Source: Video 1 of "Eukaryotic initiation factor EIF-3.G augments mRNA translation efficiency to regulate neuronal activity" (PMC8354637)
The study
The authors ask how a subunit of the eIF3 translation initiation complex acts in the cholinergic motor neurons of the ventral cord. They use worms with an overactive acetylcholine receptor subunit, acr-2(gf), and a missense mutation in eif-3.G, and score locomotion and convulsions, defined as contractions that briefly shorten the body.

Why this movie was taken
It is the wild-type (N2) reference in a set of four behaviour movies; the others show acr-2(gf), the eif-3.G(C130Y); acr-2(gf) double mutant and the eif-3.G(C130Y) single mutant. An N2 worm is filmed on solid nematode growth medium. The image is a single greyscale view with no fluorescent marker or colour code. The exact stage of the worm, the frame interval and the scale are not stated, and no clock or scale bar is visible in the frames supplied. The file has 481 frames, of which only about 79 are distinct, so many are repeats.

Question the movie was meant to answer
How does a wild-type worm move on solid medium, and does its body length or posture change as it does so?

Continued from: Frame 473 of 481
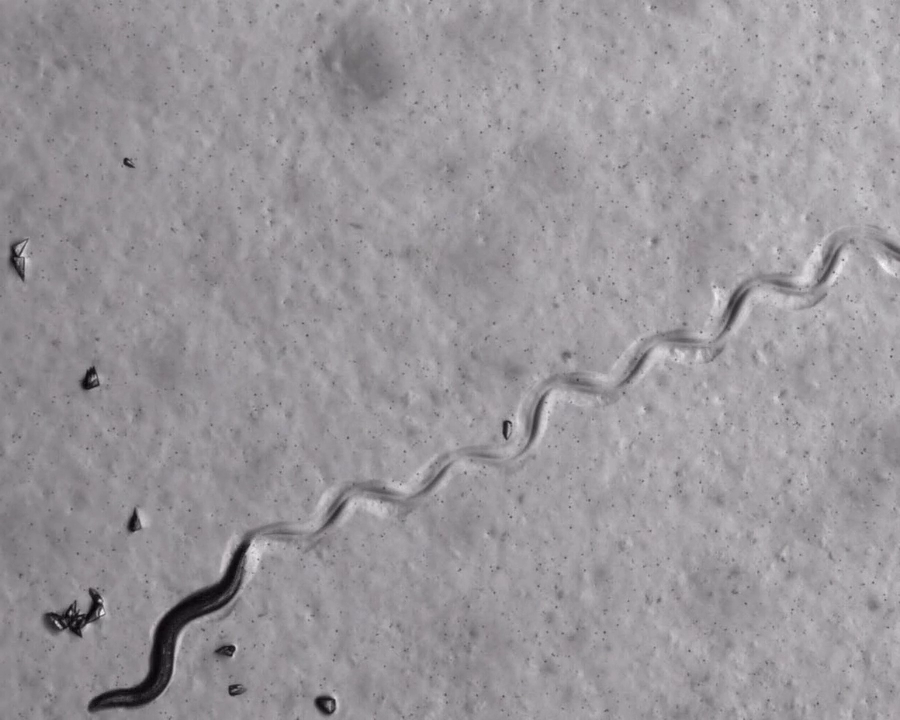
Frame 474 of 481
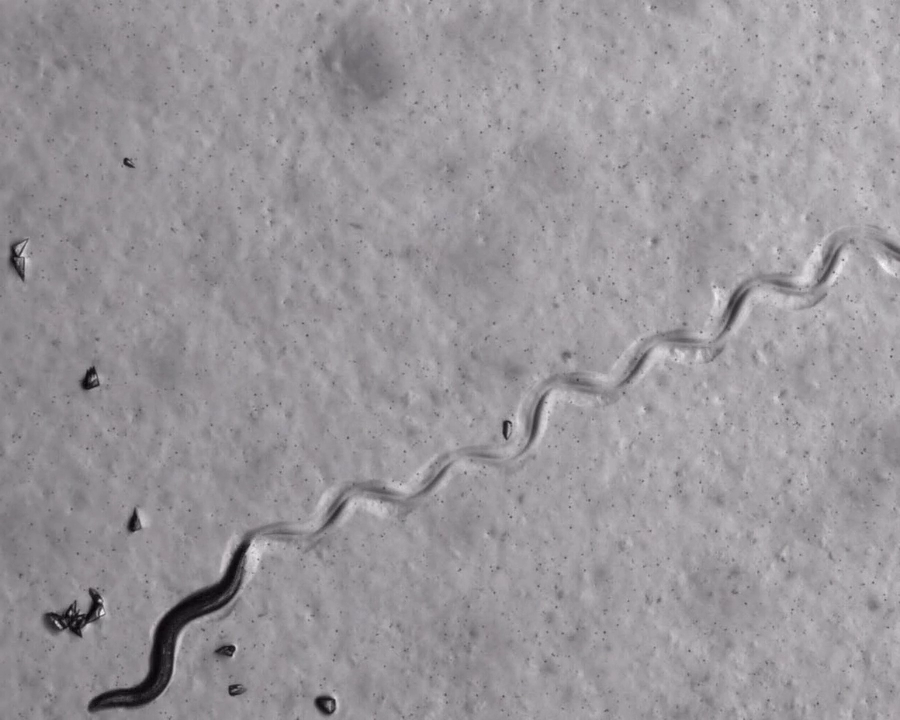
The worm does not visibly change over this one-frame step: its head, the steep neck bend, the mid-body curve and the tail all keep the same places on the agar. Because many frames in this file are repeats, this is most likely the same image shown again, so it is not evidence that the worm paused or that its motor rhythm stopped.

The held posture still shows bends alternating in side along the body, as expected when dorsal and ventral muscles contract out of phase, and body length is the same as before. The interval therefore adds no new evidence about steering, slip or convulsions, and the earlier reading of steady forward crawling without convulsive shortening stands.

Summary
A wild-type C. elegans crawls by bending alternately dorsally and ventrally and passing each bend from head to tail. In other work, cholinergic motor neurons excite muscle on one side while driving GABAergic inhibition of the other (PMC2787625), and proprioception helps carry the bend backward; none of that activity is visible here. With no clock, times are frame numbers.

At frame 1 the worm already holds an S-shaped wave, and by frame 39 it is clearly moving forward. Its head then keeps swinging from side to side, each swing starting a new half-wave. Older bends stay nearly fixed on the agar as the body slides through them, and the tail leaves them behind as a groove. Deep head swings, as near frames 123 and 322, open to a shallower bend once the neck follows. The worm passes a small object between about frames 123 and 252 without reversing. From about frame 352 to 473 its path turns gradually, by roughly 30 degrees. Net head displacement is nearly three body lengths.

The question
The N2 worm moves by sustained, smooth forward undulation. Its posture changes continually because bends travel along the body, but its length along the curved midline shows no clear change: no measured posture is more than about 4% shorter than the median. The continuous groove at frames 212, 352 and 474 records the regular path, and head and tail advance by similar amounts in each interval examined. End-to-end distance can vary with bending and should not be read as contraction.

The movie answers clearly for gait and shows no convulsion. It answers only partly for length: the tail tip blends into the groove, only about fifty postures visibly differ, and a brief or slight shortening could be missed. One animal cannot give speed, variability or an effect of eif-3.G.

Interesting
First, the head bends more than the body. The swings near frames 123 and 322 both reach about 100 degrees to the body behind, and in both the neck settles near 70 degrees and holds it. The neck may damp head swings, or the channel in the agar, which makes each segment follow the one in front (PMC2430527), may smooth them. I am fairly sure of the overshoot and unsure of the cause; curvature maps with head or B-type motor neuron imaging or silencing would test it.

Second, the worm turns late without a reversal or sharp turn. Two equally deep swings had different outcomes: after the first the return swing brought the path back, but after the second it fell about 15 degrees short, and the next deep swing was kept steeper. This suggests gradual steering by unequal successive bends. I am fairly confident of the turn, but not that it answers a cue. Controlled odour gradients and measurements of dorsal–ventral bend bias would help.

Third, the worm passes the small object without reversing, although its flank comes close enough that contact cannot be excluded, and the object does not move. The worm may not have touched it, the touch may have been too weak, or forward drive may have prevailed. Confidence is low; close-up filming with calibrated obstacles and touch-insensitive mec-4 mutants could separate these.

